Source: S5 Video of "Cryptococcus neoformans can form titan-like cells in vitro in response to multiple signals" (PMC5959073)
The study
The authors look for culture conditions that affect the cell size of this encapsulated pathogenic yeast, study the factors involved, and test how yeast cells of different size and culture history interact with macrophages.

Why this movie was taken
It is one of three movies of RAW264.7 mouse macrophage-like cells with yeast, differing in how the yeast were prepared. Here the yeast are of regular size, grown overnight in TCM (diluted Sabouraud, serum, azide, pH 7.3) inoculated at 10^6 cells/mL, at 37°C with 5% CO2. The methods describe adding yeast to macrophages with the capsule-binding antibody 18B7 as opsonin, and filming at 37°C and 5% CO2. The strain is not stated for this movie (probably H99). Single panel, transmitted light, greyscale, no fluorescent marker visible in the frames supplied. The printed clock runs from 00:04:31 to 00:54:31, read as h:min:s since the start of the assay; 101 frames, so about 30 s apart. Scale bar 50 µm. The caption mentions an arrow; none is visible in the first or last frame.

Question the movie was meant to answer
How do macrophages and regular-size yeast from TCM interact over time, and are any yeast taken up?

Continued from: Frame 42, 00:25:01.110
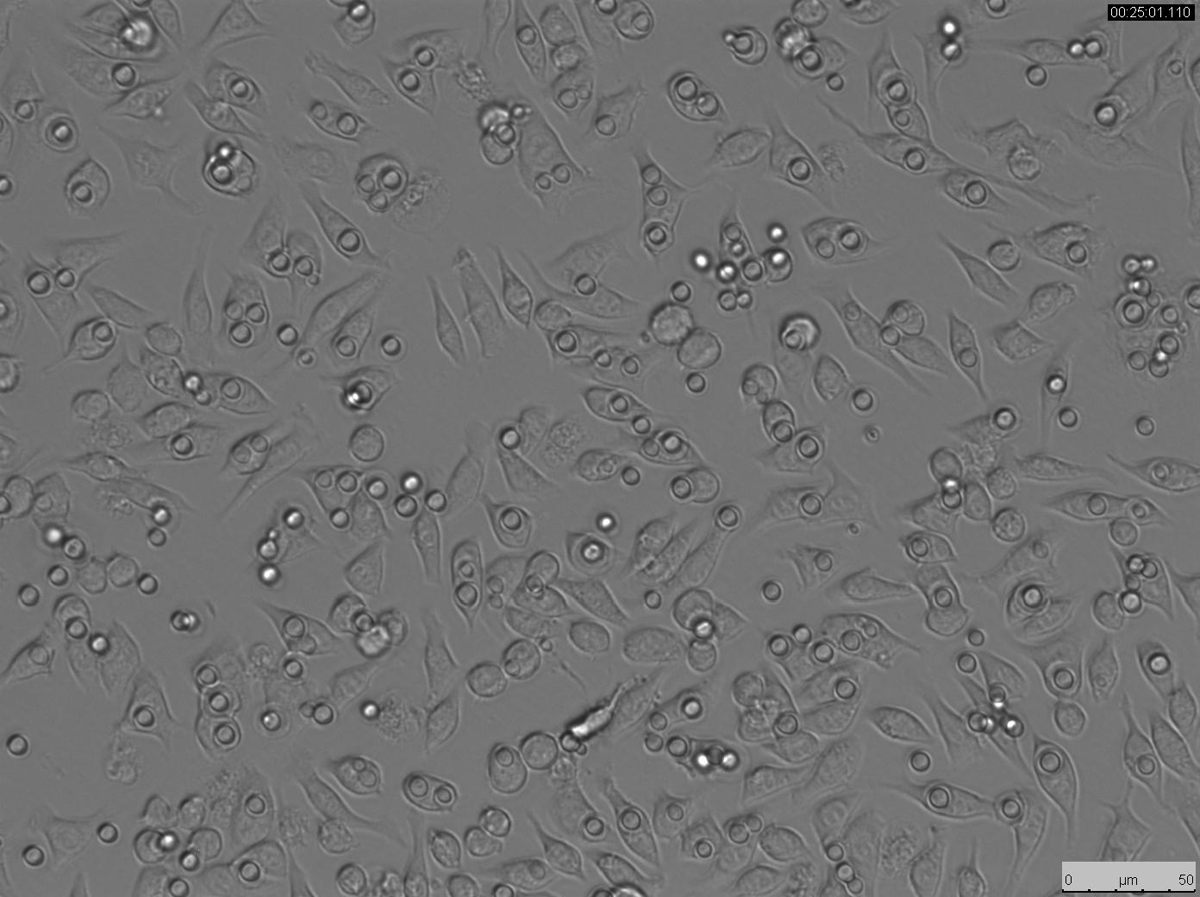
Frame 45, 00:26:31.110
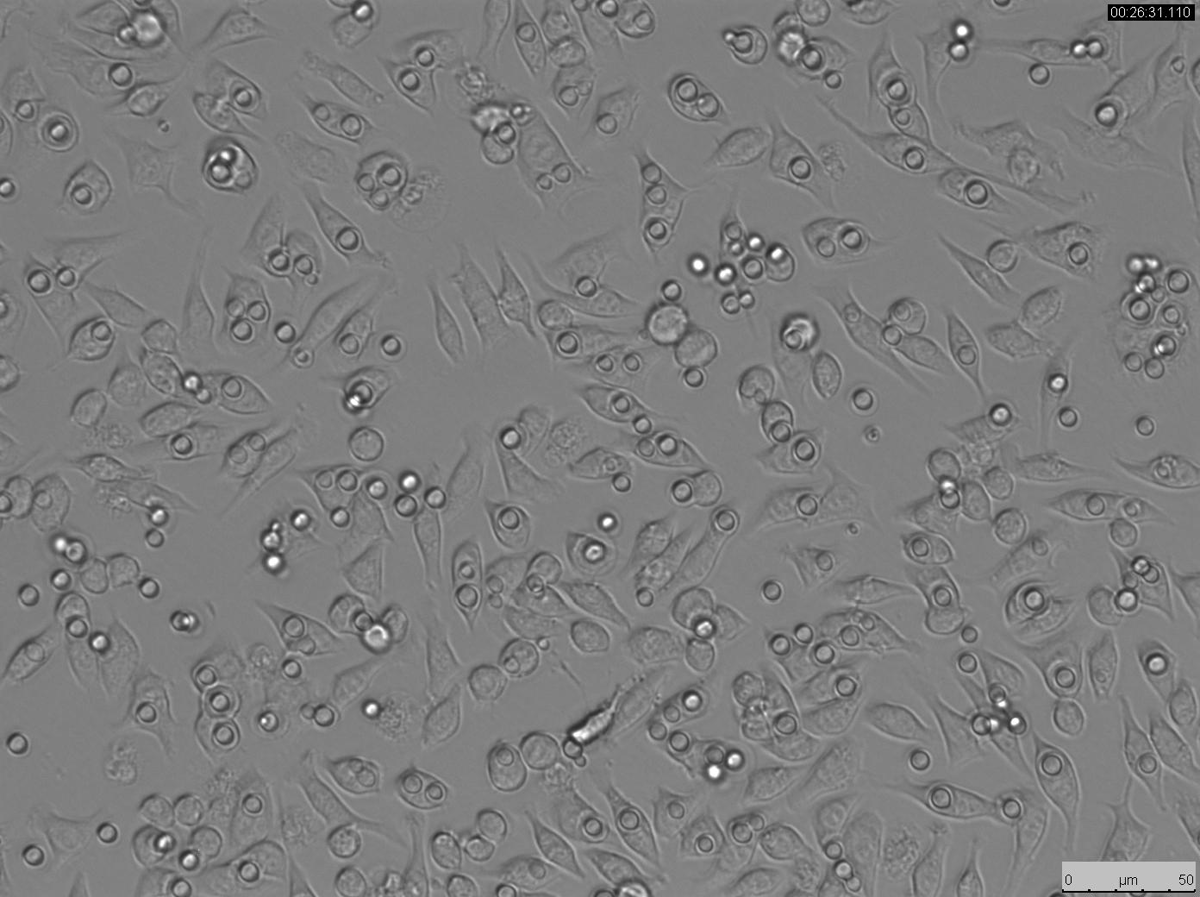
Macrophages mainly hold or haul what they have already captured, while some yeasts at their surface are being gathered. In the marked cell, the third yeast moves about 2 µm nearer its companions over these 90 seconds and now lies within the cell's outline, with a thin strand of tail trailing beyond it. That fits membrane closing past the yeast, followed by continued contraction.

In the group beside the bright, elongated debris, two yeasts move about 5 µm each over 90 seconds, in small steps in the same general direction, and close into a row with a third yeast. A fourth yeast touching the group shifts much less. This steady, selective movement fits a macrophage pulling on antibody-coated capsule by actomyosin contraction, although contact with a moving neighbour could also do it, and I see no membrane closing around them.

The two bright yeasts just below make a useful contrast: they wander one way and then back by several micrometres. They still lie above the focal plane, so they are probably loose and jostled by fluid.

The oval cell retains both of its yeasts. The daughters remain round, and the yeast by the upper one slips a few micrometres without being enclosed.

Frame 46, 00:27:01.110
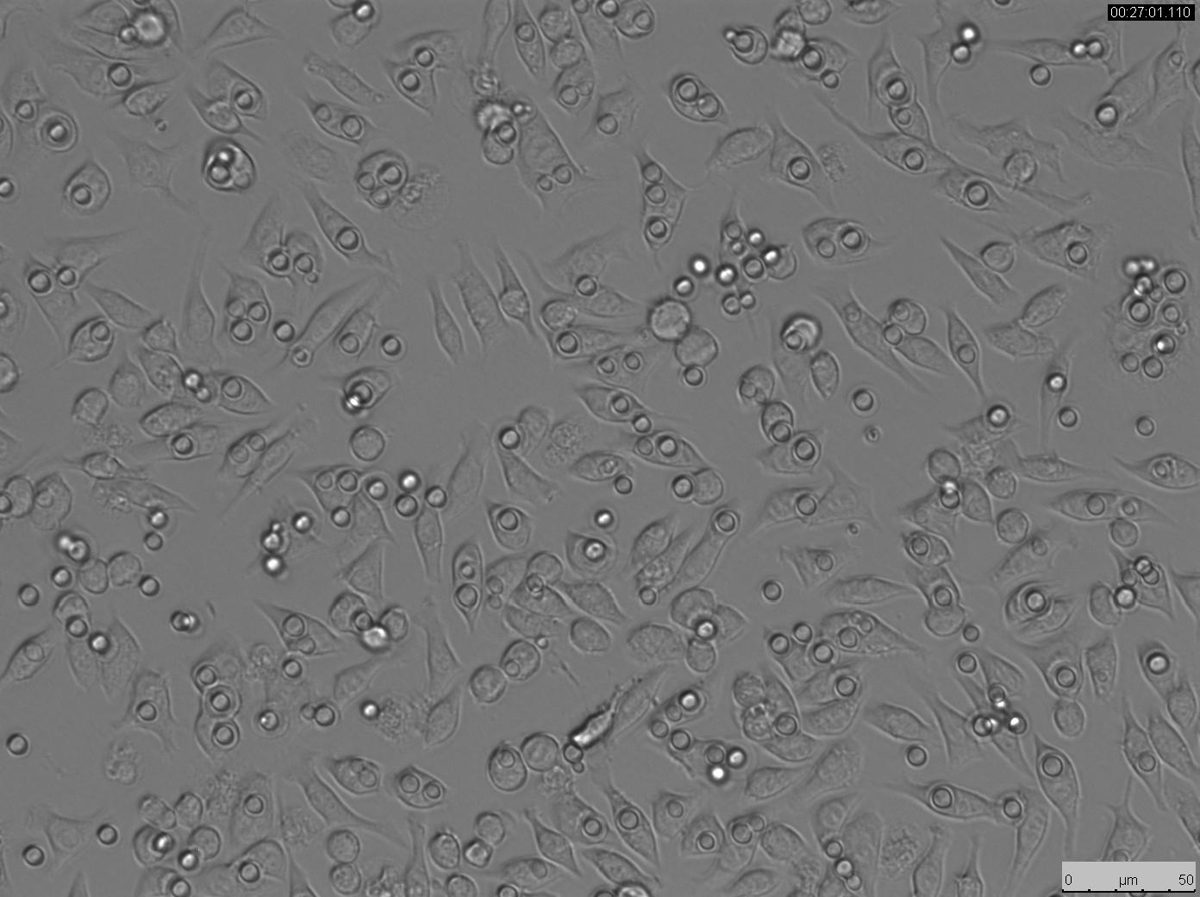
Macrophages mostly retain what they have caught over these 30 seconds, and no new capture is complete. The marked cell keeps its three yeasts within its outline, with the third creeping less than 1 µm closer. The row beside the debris also holds its shape, so that gathering has paused without being undone, though this does not show that any membrane has closed.

The two daughters now differ. The yeast below the lower one lies against its rim, about 4 µm nearer than at 24.5 minutes, so this daughter may be starting to bind and pull. The yeast beside the upper daughter slides about 5 µm around the rim, while the daughter itself shifts only a couple of micrometres. It remains close to the surface, which favours weak tethering or chance proximity over a firm Fcγ receptor grip. Near the top of the field, two bright out-of-focus yeasts also shift by a few micrometres, probably drifting.

Below the daughters and to their right, a spindle-shaped macrophage with no obvious yeast loses a bright fold and broadens at one end, probably through cytoskeletal remodelling. The free yeast about 20 µm beyond that end does not move, so this reshaping has not made contact.

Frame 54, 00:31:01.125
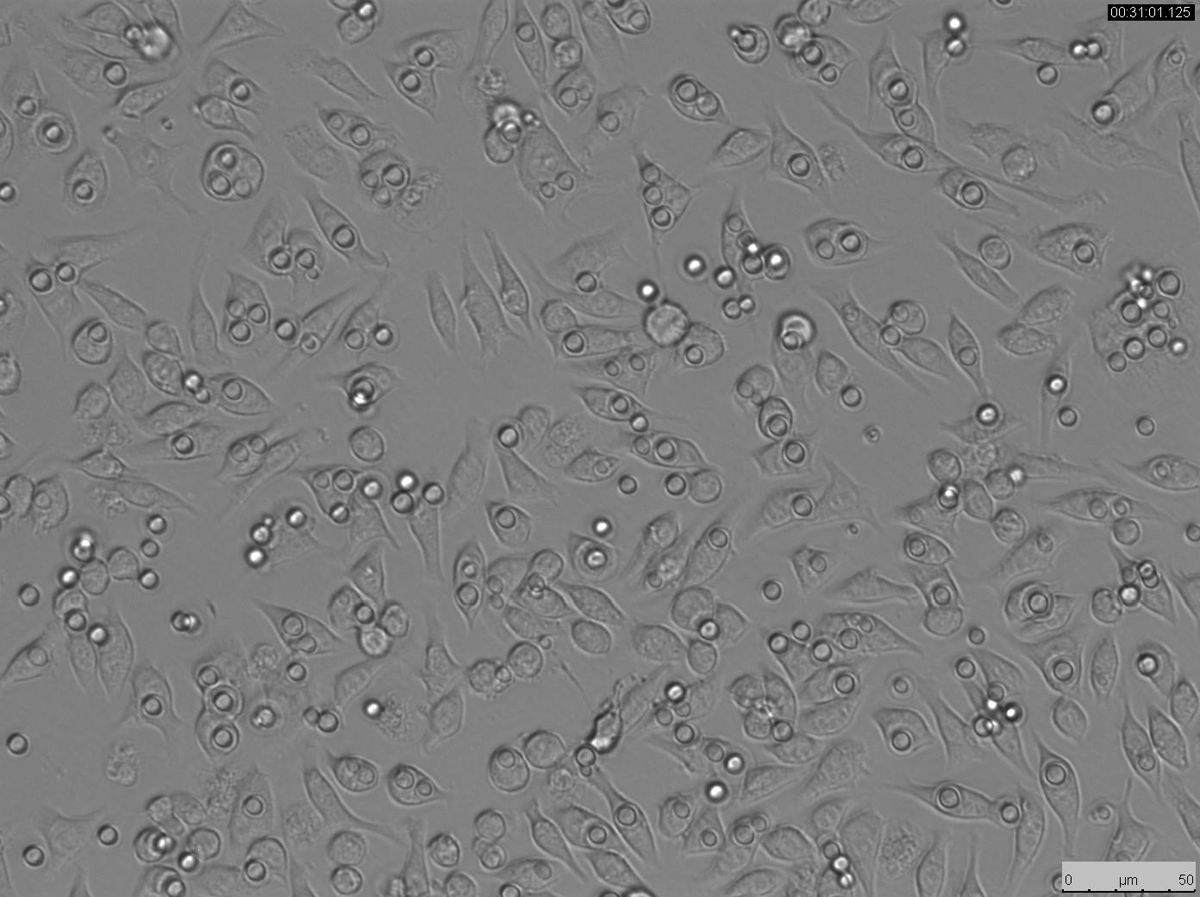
Several macrophages draw bound yeast into their bodies within about four minutes. Right of centre in the lower field, a yeast starts just beyond the edge of a spindle-shaped macrophage that holds no obvious other yeast. The cell's edge reaches it within the first minute or so, and the yeast then moves in, mostly in the second half of the interval, roughly 8 µm in all, while the cell shortens and broadens until its outline surrounds the yeast. This fits Fcγ receptor binding to 18B7 followed by actin-driven advance and contraction, although closure of the membrane cannot be seen. Another small yeast has settled a few micrometres off its opposite edge.

Among the three spindle-shaped macrophages below the daughters, the yeast that arrived at 24.5 minutes is now within one cell's tip. A neighbour shortens and brings in a yeast it had held on its tail.

The lower daughter encloses the yeast below it by about 29 minutes, so uptake capacity has probably returned some 12 minutes after its furrow appeared. The upper daughter remains round, its neighbouring yeast still outside.

The marked cell finishes its haul near 29.5 minutes: the third yeast has travelled about 20 µm in 12 minutes and now sits beside the others. In a large round macrophage at upper left, a bright yeast comes nearer to focus alongside its neighbours, consistent with sinking into the cell.

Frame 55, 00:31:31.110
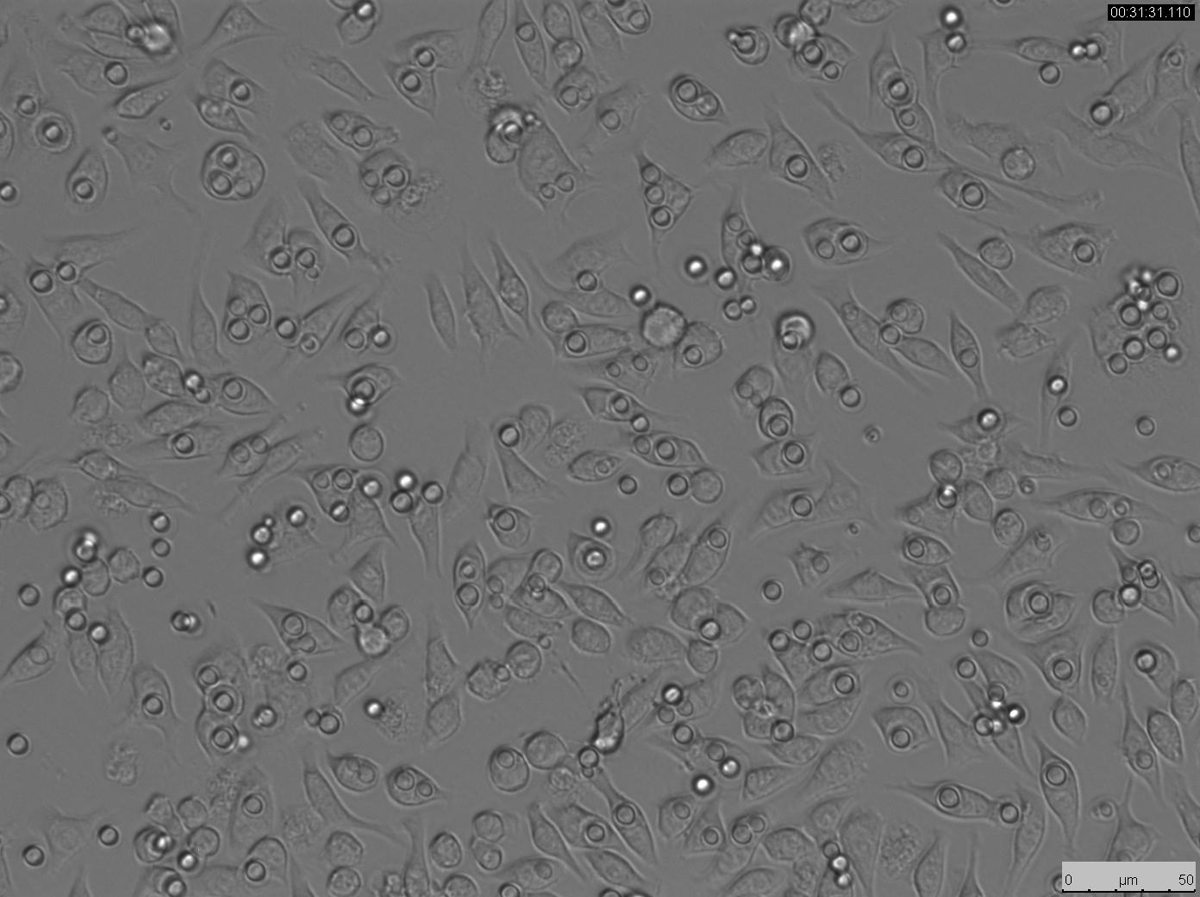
Macrophages mainly retain their cargo over this half minute, while at least one more small fungal particle reaches their level. In the lower right, a bright, out-of-focus body at the edge of a round macrophage is replaced by a sharp little ring about 6 µm away, just off that cell's rim. This is probably the same small yeast sinking into focus, so sedimentation still supplies prey. It has no clear grip on the macrophage yet, and its sideways slip as it settles argues against firm Fcγ receptor binding.

Nearby macrophages keep their enclosed yeasts in place, including the broad cell whose yeast sits within several curved membrane or vacuole-like outlines. The tight group of bright yeasts just below barely rearranges, so it shows no net hauling. By contrast, a bright yeast still above focus near the elongated debris shifts about 6 µm, which fits drift. No new enclosure is evident, as expected when earlier captures took minutes.

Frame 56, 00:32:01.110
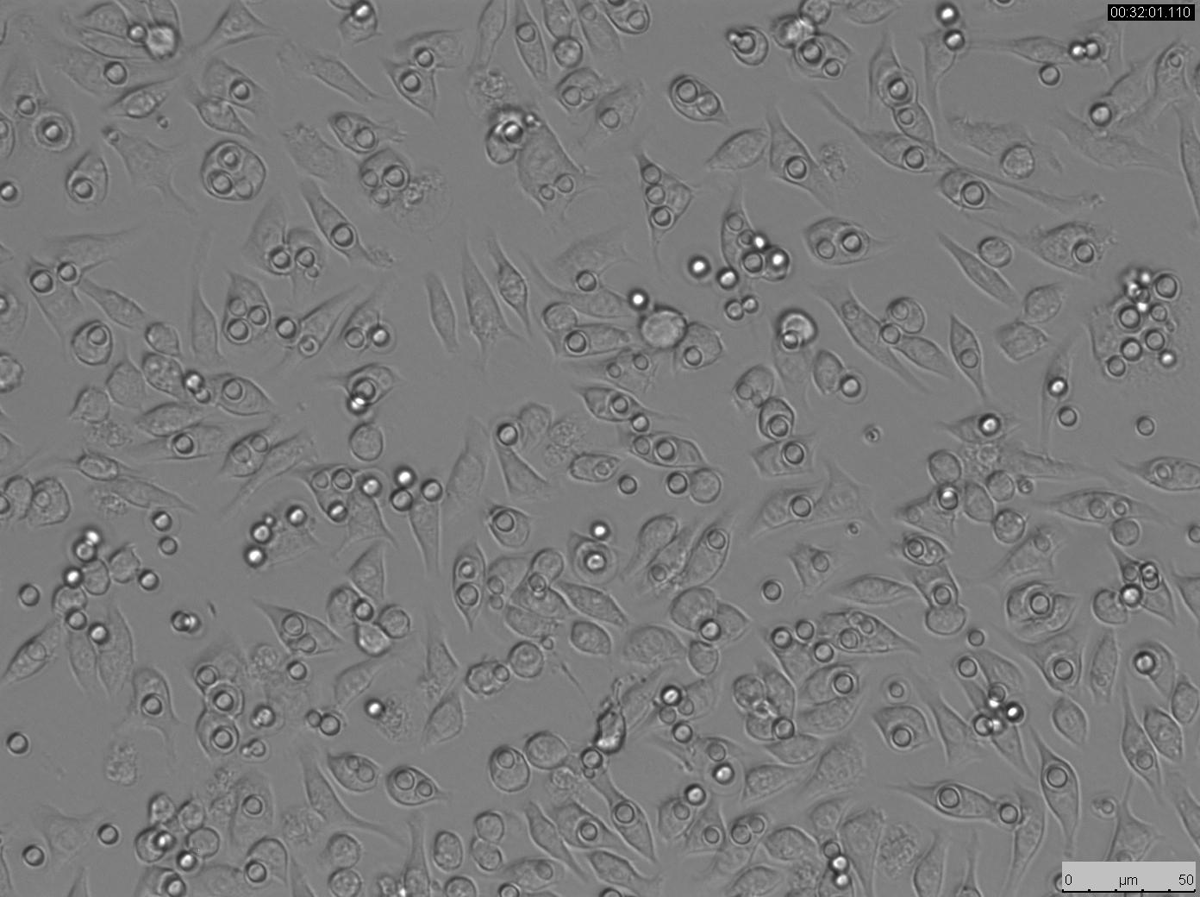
The macrophages hold their captured yeast steady over these 30 seconds, and no new enclosure or release is visible. The small yeast that had just sunk beside the round macrophage at lower right stays just off the rim. It has finished settling, but nothing shows the cell reaching for it, so proximity alone has not yet started capture.

Cells without obvious cargo keep remodelling. A roughly triangular macrophage left of the broad vacuolated cell smooths into a slimmer spindle, probably by pulling in a protrusion through actomyosin contraction, and gains no yeast by doing so.

The tight group of bright yeasts below the broad cell keeps its arrangement, so the macrophages beneath still show no net pull on it. Near the elongated debris, two yeasts shift about 3–5 µm in a similar direction while a neighbour hardly moves. Both are still bright and above focus, so drift of loosely held yeast is likelier than hauling.

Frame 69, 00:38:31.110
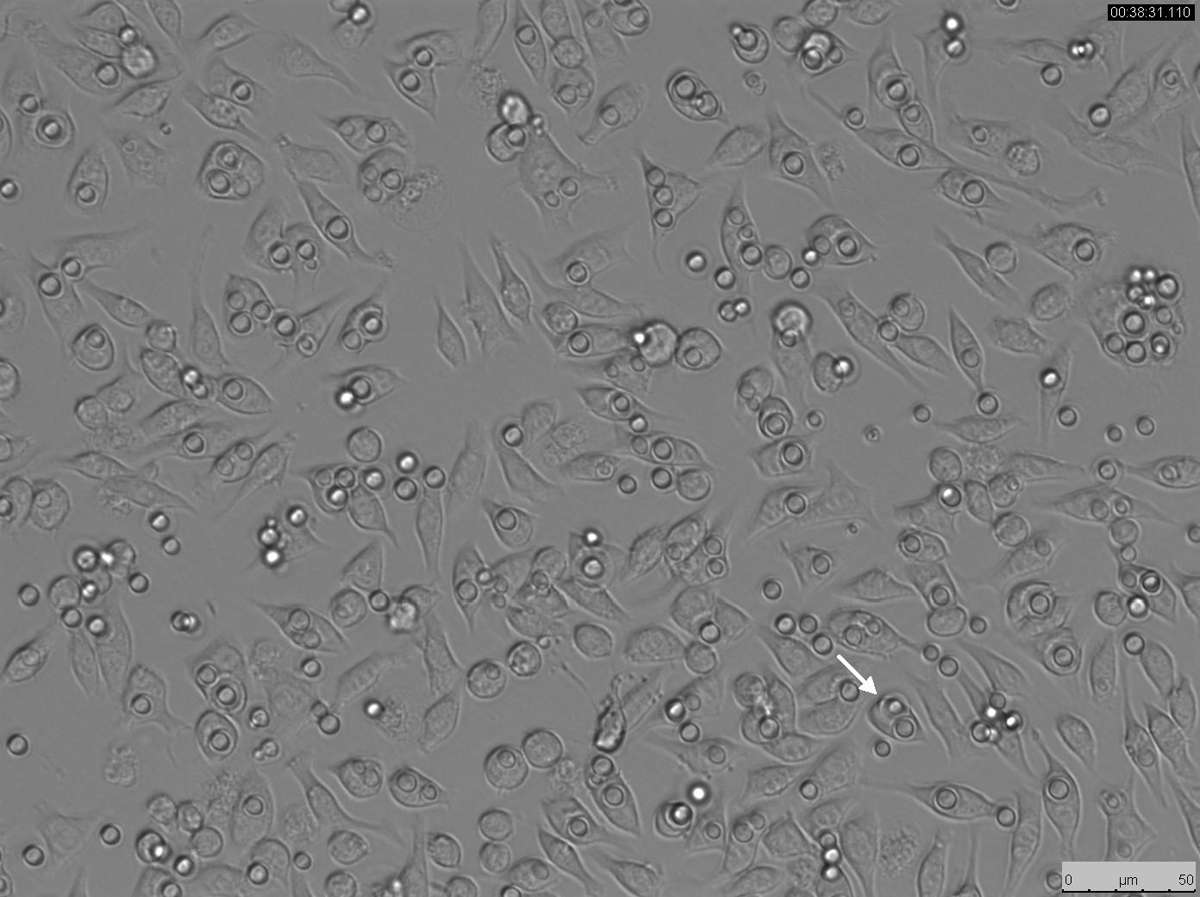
The newly marked macrophage, which drew in its first yeast before 31 minutes, gives another clear capture. The newcomer has lain a few micrometres off its upper edge since about 31 minutes and stays there until about 36.5 minutes, while the cell's edge reaches it. It then moves in by about 5 µm over the next minute. The two yeasts end roughly 10 µm apart, down from about 17 µm, as the cell becomes compact and a curved outline partly surrounds the newcomer. This fits slow Fcγ receptor binding to 18B7 on the capsule followed by faster actin-driven wrapping and contraction, though sealing of the membrane remains unproven. A third yeast settles just off the lower edge at about 35.5 minutes and stays still.

Above the middle of the field's right half, a yeast moves steadily about 8 µm from another macrophage to the tail tip of a spindle-shaped cell already carrying one. Traction is likely, because a yeast that settled nearby in open space stays still.

The upper daughter behaves differently: its bright yeast slides many micrometres around the rim and is still unenclosed, more than 20 minutes after the furrow appeared. New arrivals show that sedimentation keeps supplying prey.

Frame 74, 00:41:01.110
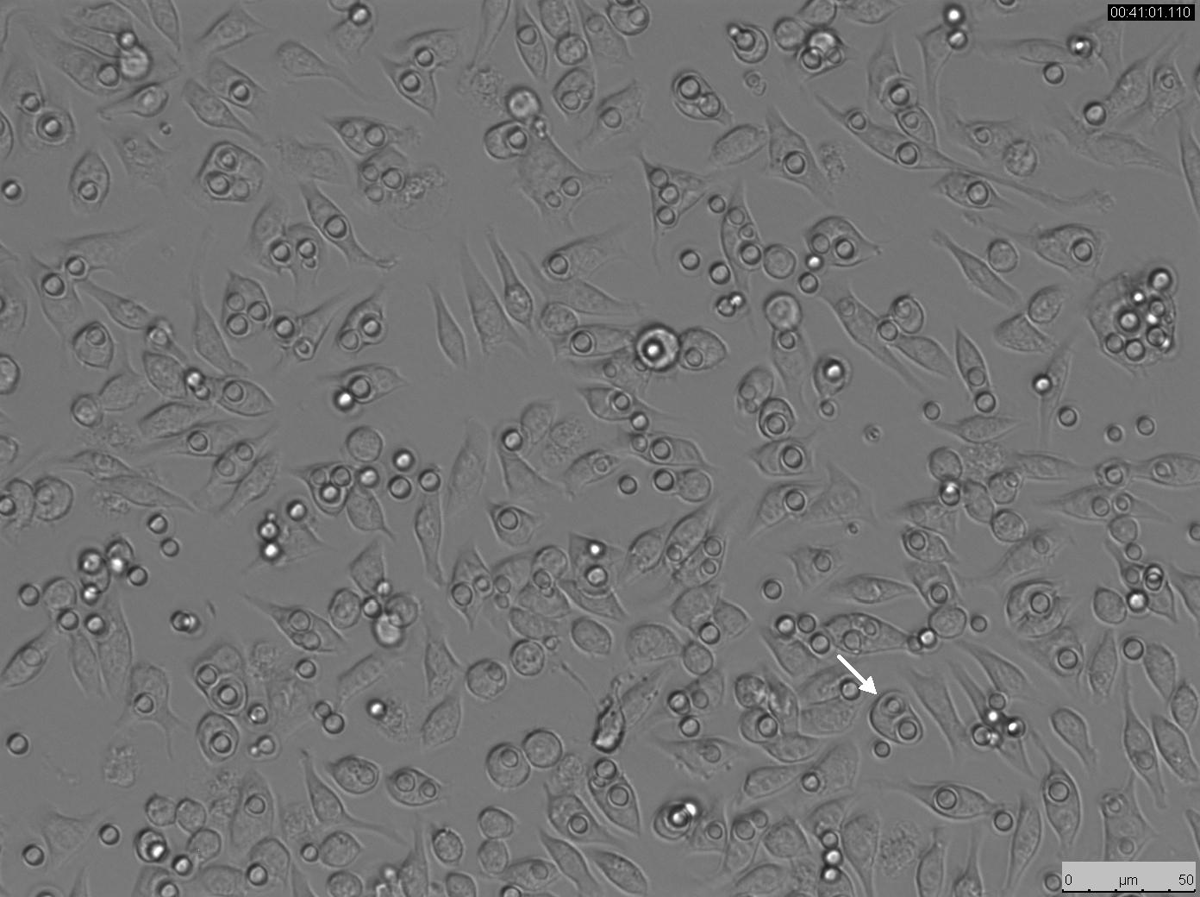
Macrophages are closing the distance to bound yeast, and here the cell sometimes moves more than the yeast does. In the spindle-shaped cell that gained a yeast at its tail tip, the outer yeast stays nearly still while the cell shortens from its far end and carries its earlier yeast toward it, mostly around 40 minutes. The gap shrinks from roughly 18 to 10 µm. This fits actomyosin contraction around a firm attachment at the tail, but the outer yeast is not yet visibly enclosed.

The upper daughter changes at last. Between about 39 and 40 minutes the bright yeast that had wandered around its rim moves about 7 µm onto the cell body and then stays within the outline, some 23 minutes after the furrow appeared. Uptake has probably begun, but the yeast is still well above focus and could be resting on top. To the left of the spindle-shaped cell, a small macrophage likewise shifts under a bright yeast at its edge until their outlines overlap.

The newly marked cell keeps both yeasts and stays compact, supporting stable retention. By contrast, a bright yeast right of the elongated debris travels about 6–7 µm over two to three minutes onto a macrophage already carrying one; settling or drift is as likely as engulfment. Another yeast sinks into focus beside the first marked macrophage.

